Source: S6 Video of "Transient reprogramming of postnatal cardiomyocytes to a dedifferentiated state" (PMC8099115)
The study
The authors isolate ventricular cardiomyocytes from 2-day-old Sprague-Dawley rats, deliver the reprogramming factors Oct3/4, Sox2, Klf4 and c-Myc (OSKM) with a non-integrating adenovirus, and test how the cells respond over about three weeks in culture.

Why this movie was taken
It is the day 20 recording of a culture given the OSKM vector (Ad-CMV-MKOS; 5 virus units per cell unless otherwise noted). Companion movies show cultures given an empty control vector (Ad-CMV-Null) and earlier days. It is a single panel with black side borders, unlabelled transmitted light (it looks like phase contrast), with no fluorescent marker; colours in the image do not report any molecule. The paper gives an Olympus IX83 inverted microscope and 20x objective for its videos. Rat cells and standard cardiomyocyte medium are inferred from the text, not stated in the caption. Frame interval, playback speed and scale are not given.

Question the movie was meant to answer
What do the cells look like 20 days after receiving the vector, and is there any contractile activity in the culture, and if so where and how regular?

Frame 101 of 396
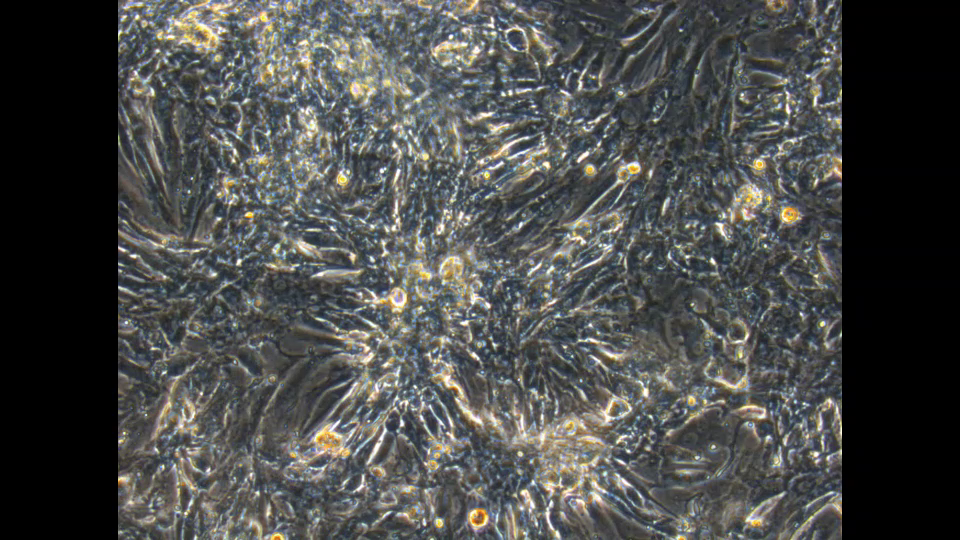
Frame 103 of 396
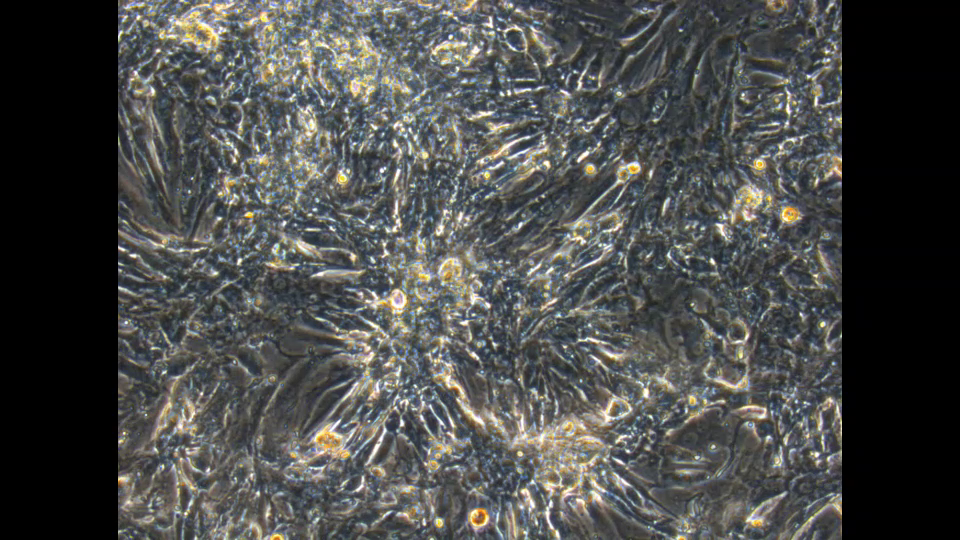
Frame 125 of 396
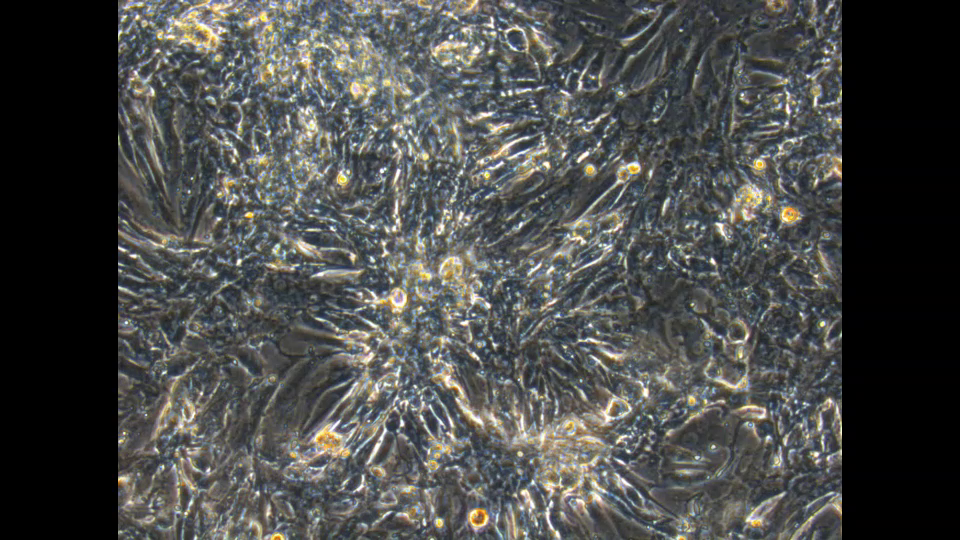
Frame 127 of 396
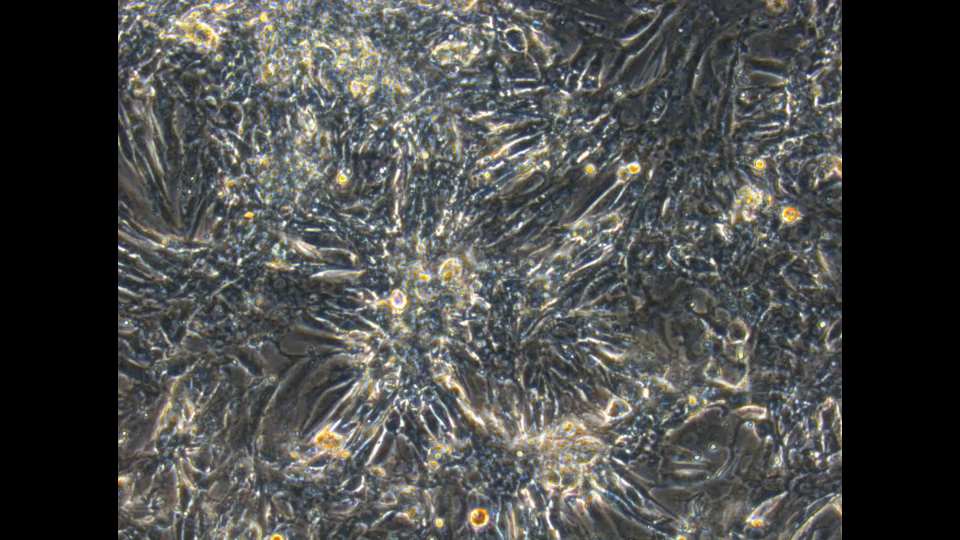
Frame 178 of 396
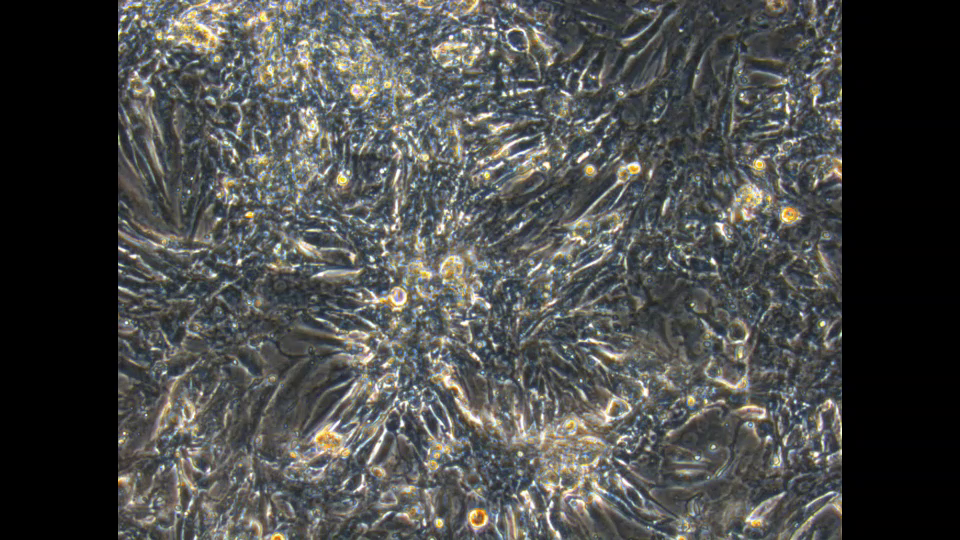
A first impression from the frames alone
Beats come as doublets with a fixed short interval, separated by long unequal rests, and always stop after two. Seen: onsets near frames 100/124, 235/259 and 343/367. The interval within each pair is about 24 frames every time, to within the roughly three-frame image step. The gaps from second beat to next first beat are about 111 and 84 frames. No run reaches a third beat. Neither gap is a whole multiple of 24, so random dropping of beats from a steady 24-frame pacemaker does not explain it easily. Each second onset falls just after relaxation is complete or nearly complete (about 121, 253 and 361). Established: fixed coupling of an extra beat is typical of triggered activity (after-depolarisation from sarcoplasmic reticulum calcium release) or of one re-entrant circuit, and stretch or release can also depolarise myocytes. Inference: the first beat may cause the second, by calcium overload, by one turn around a loop outside the view, or by mechano-electric feedback as the stretched tissue recoils. It is unexplained why the second beat does not cause a third. Only three pairs were recorded.

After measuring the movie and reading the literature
Heart-cell sheet beats in pairs, then rests
In one 20-day recording of heart cells given reprogramming factors, the whole visible sheet contracts in three closely spaced pairs separated by long unequal rests, and the second contraction of each pair is slightly shorter; why this happens, and whether the treatment matters, cannot be told from the movie.

At day 20 the visible sheet of treated heart cells contracts as one unit, and all 3 fully recorded groups of beats are pairs. Onsets measured in 70 image tiles give intervals within pairs of 23.6, 23.6 and 24.8 frames, with rests of about 110 and 85. The pairing is real, but the short interval is narrow, not fixed. "Always two" holds firmly for 2 of 3 pairs: the file ends about when a third beat of the last pair would fall due. The movie opens on the tail of a beat whose relaxation resembles a second beat, suggesting a fourth, unfilmed pair (inference).

The tests that would show the first beat causing the second (single-beat pacing, voltage or calcium maps, drugs, a long recording) cannot be run here. What the pixels do show is that the second beat is about one frame shorter in nearly every tile. Its weakening is modest: 10-13% measured from its own onset, but only 2-5% in absolute peak, because some 8% of tension remains when it begins. Any premature beat would do this (established knowledge), so it does not identify a cause. Tiles start moving in a similar pattern in both beats, consistent with a shared route of entry, although electrical conduction is far too fast for this sampling.

None of the 5 other movies shows pairs. The day 20 control has four single beats at long intervals resembling the rests here, which favours a slow rhythm with extra beats attached, at about 50%. Against it, control cultures at days 3 and 10 run steadily at 18-21 and 26-29 frames, so 24 frames is an ordinary rate. A distant pacemaker that fires twice and pauses, at about 40%, would look the same. The day 10 treated culture has four singles, against a treatment effect. Files may differ in time base.

During the rests, small patches twitch without spreading. I tested whether their timing speaks for or against calcium-triggered extra beats; the control movie behaved differently and contaminated the count, so the test decides nothing.

The paper cites this movie for maintained beating only, and the text passages and Figs 2-6 that I opened contain no rhythm analysis. Pauses between faster bursts are already described in untreated neonatal rat monolayers (PMC4452796), and short intervals mixed with long pauses in murine cultures (PMC9541716). What is left as new is three near-equal pairs in one field: a new case of a known kind of irregular beating, with cause, mechanism and link to reprogramming untested.

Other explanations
1. Two-beat burst of a pacemaker outside the field that then pauses (fatigue or exit block), about 40%. For: run rates near 24 frames exist in Null cultures; pauses between faster bursts are published. Against: no group of three or more in the 2 fully testable groups. It predicts almost the same pixels as the favoured reading.
2. Triggered calcium release as cause of the second beat: untested. Small non-spreading twitches occur in the rests, also in Null. Their timing does not decide: in the main movie events per image rise from 2/8 at 15-30 frames after a beat to 7/9 at 60-75 and 10/9 at 75-90, but Null gives 30/9 at 15-30, where residual relaxation or jitter contaminates the count. I withdraw the timing as evidence either way.
3. One turn of a circuit outside the field: compatible with the narrow interval; no circuit seen and conduction unresolved.
4. Mechanical recoil: second onset follows half-relaxation by 11.4, 10.9, 12.7 frames, no tighter than onset-to-onset. Undecided.
5. Chance order of independent intervals: L S L S L S is 1 of 20 orders; if the partly seen opening interval is left out, 1 of 10. Unlikely, not excluded. Gaps of 4.6 and 3.6 times 24 argue against dropped beats of a steady clock.
6. Splice, codec or stage artefact: rejected; waveforms differ and motion is regional.

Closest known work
Nearest: PMC4452796 (opened, passages): neonatal rat monolayers filmed label-free, with variable period, pauses over 3 s, 'occasional pauses between bursts of faster beats' and spontaneous re-entry. Same: irregular runs and pauses in the same cell type without reprogramming. Differs: 48 h cultures; no repeated two-beat groups in the passages read.
PMC9541716 (opened, passages): murine ventricular cultures with sequences of short intervals, long pauses, shifting origin, faster beating on stretch and release. Differs: no repeated pairs in passages read.
PMC5644204 (opened, passages): progenitor cells cocultured with neonatal rat myocytes raise tachyarrhythmia (42.0 vs 5.4%). Differs: fast rhythms, not pairs.
PMC21500, bursting calcium rotors in cultured monolayers: title seen in a reference list, could not be opened; a lead only.
Left as new: three near-equal two-beat groups in one OSKM-treated day 20 field. No OSKM rhythm paper in the results of one search.

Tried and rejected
Extra beat at frames 16-25 of the main movie: image jitter.
Partial follower 25 frames after a beat in day 10 MKOS: jitter plus keyframe, contraction signal flat at 0.08-0.07.
Different origin for second beats: lag maps alike.
A strongly weaker second beat: the 10-13% drop shrinks to 2-5% in absolute peak; the shortening survives both measures.
Local twitches timed against the second beat: first count gave 52 of 78 at or beyond 55 frames; after removing keyframe images the main movie still peaks at 75-90 frames but Null does not, so the test failed its control.

